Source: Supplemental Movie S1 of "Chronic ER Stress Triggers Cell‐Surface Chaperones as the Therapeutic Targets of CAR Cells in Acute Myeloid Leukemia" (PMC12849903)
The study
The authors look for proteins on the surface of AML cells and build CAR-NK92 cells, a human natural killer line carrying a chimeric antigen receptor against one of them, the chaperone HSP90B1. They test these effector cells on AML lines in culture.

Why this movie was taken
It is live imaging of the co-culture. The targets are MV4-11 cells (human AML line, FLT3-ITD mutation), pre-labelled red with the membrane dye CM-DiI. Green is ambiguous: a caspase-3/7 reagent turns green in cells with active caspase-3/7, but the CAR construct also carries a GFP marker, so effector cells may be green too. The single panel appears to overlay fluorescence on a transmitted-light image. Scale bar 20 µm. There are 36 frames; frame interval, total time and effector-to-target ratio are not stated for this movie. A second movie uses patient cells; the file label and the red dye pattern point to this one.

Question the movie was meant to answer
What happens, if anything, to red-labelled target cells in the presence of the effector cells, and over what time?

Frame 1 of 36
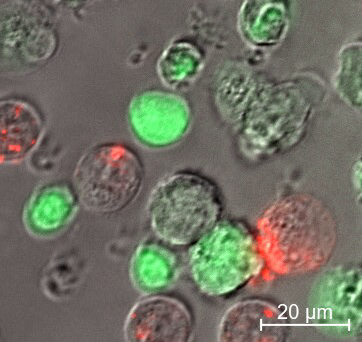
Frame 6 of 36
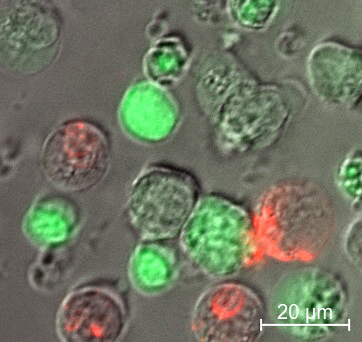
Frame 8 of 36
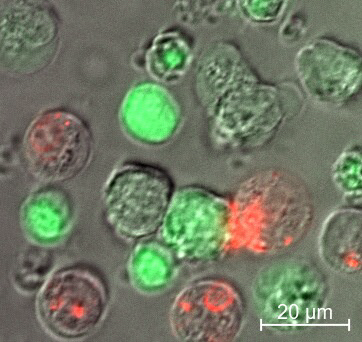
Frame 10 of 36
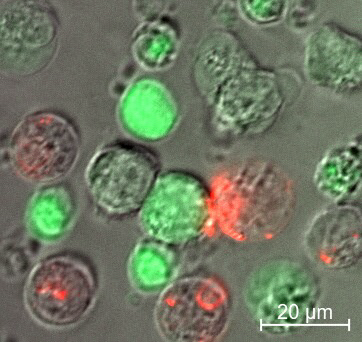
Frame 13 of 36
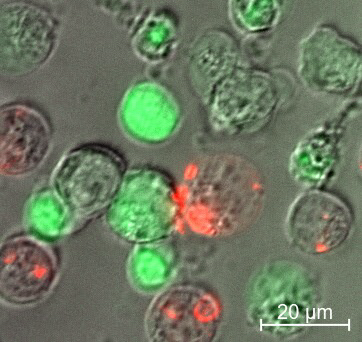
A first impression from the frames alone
Target membrane stays polarised toward the synapse while the pair turns, with the caspase-positive core on the far side. Frames: CM-DiI is densest at the contact from frame 1. The contact-to-target axis later swings from roughly horizontal to roughly vertical, yet the order effector, thin dye strip, dye mass or lobes, caspase-positive core is kept. Free-side domains meanwhile slide around the edge. Chance overlap or simple rotation explains this poorly. Bystanders show only scattered spots. Inference: target membrane or endolysosomal compartments may be held at the synapse by receptor clustering, repair exocytosis or a local barrier. The strip could be captured membrane or remnants of an earlier target. The polarity is clear, the mechanism is not.

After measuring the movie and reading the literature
Dying leukaemia cell keeps stained membrane facing killer
In the one killer-leukaemia pair filmed, the leukaemia cell keeps most of its membrane dye on the side touching the killer in all 36 frames, even while the pair swings through about 95 degrees and the cell starts to die, but because the two are already touching in the first frame the cause cannot be told.

The tests that would decide cause cannot be run on this material: there are no frames before contact, no second engaged target, no clean non-killing contact, no markers and no 3D. What follows concerns one cell.

In that cell, CM-DiI is concentrated toward the effector in 36 of 36 frames. The effector-facing half holds 72-99% of it. Interior dye, largely without the contact strip, points at the effector with an SD of 18 degrees. The direction to the effector swings about 95 degrees between frames 16 and 31 and the dye follows; lab-fixed dye would be about 75 degrees off. Jittered outlines keep the average share near 85%, though the worst single interior frame falls to 52%.

The caspase-positive core appears only at frame 22. It lies beyond the dye mass, away from the effector, in 14 of 14 frames, but is near the cell centre until frame 25 and truly far-side only in frames 26-36. The three-layer order therefore does not span the movie.

Several results weaken the first reader's account. Unengaged cells can be as lopsided as the engaged one (0.12-0.71 in 17 samples), so only the amount of dye and its lasting direction stand out. Total dye does not rise over the movie. Simple rotation explains much: the effector slows while the target drifts on, and dye and core turn with the axis. A rim patch that slid past the far pole resists a wholly rigid account, but its largest steps coincide with poor texture tracking, so target roll is not excluded. Dye at a dim neighbour exceeded a mirrored free site in 4 of 8 frames only, and that neighbour may be an effector.

The best reading is a stable adhesion holding a dye-rich pole. Why the pole is dye-rich is untested; recruitment and captured membrane stay open, though no red builds up inside the effector. Movie S2 uses an antibody label and offers no comparable pair.

Figure 5f shows the contact dye without comment; its 0, 2 and 4 min panels match frames 20, 22 and 24. This suggests at least 21 minutes of contact before caspase signal. Figure 6 and the supplement legends add nothing on it.

The nearest opened paper shows multivesicular bodies facing NK-92 MI cells; others show lysosomes facing CTLs and lasting actin in CLL, the last two linked to resistance. New here is only a single AML cell that died while polarised.

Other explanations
1) Active target-side recruitment of endolysosomes or membrane, about 20%. For: more dye than any measured bystander; published target-side polarisation. Against: dye already there in frame 1, total dye shows no steady rise (253 at frame 1, 258 at frame 36), no marker, asymmetry no greater than some bystanders.
2) Captured membrane or debris of an earlier target as main source of the strip, about 15%. For: persistent strip, excess dye, effector-edge fringe of 33-50 units in sampled frames 1-25. Against: effector interior has no red (-2 to -6) and the fringe is 0-14 in sampled frames 28-34; blur or overlap could make it.
3) Focus, saturation or overlap as full cause, about 5%. Saturation affects contrast but would not make dye follow a 95 deg swing; 3D overlap is untested.
4) Lab-fixed gradient or chance: against the 36 of 36 frames and the swing, though frames of one cell are not independent.
Contact specificity is unresolved. A bright green cell touched in about frames 26-27 drew 9-12 units against 118-154 at the effector. At a dim neighbour, rim dye exceeded the mirrored free site in 4 of 8 frames and was below it in 4 of 8. That neighbour has weak green (16, against 1-9 for background and bystander) and may be another effector.

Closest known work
Nearest opened: PMC11458426 (passages): CD63/CD9 multivesicular bodies enriched on the cancer side of NK-92 MI synapses in cells with an actin response; live pHluorin-CD63. Same: target vesicles toward an NK-92-type effector. Differs: breast cancer/melanoma, specific markers, no CAR, no turning or caspase core.
PMC4785227 (opened, passages): melanoma CD107a/CD63 late endosomes/lysosomes move to the CTL synapse within minutes; linked to resistance, whereas this cell turns caspase-positive.
PMC8181408 (opened, passages): CLL cells polarise F-actin to the NK-92MI contact at once and throughout it; those survive. Differs: actin, survival.
PMC12358872 and PMC10652537 (search abstracts only): HLA ligands polarised to the target side; trogocytosis in CAR NK/T.
Left as new: one AML cell, CM-DiI polarity kept through a turn and through caspase activation; not found in the passages opened.

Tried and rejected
Texture-based roll test: in two control cells it gave about 0 deg in 7 of 8 steps (correlation 0.57-0.86) but failed in one (12 deg, 0.24); in the target many steps fell to 0.2-0.3 with absurd values (153, -171, 84 deg), so net roll is not measurable. First bystander outlines were partly mis-centred and gave asymmetry up to 0.97 from 16-px specks; replaced by a check. S2 as replicate: rejected, different dye and no lasting contact. Dye transfer into effector interior: none seen. Second MV4-11/effector contact in S1: none among 17 bystander samples.

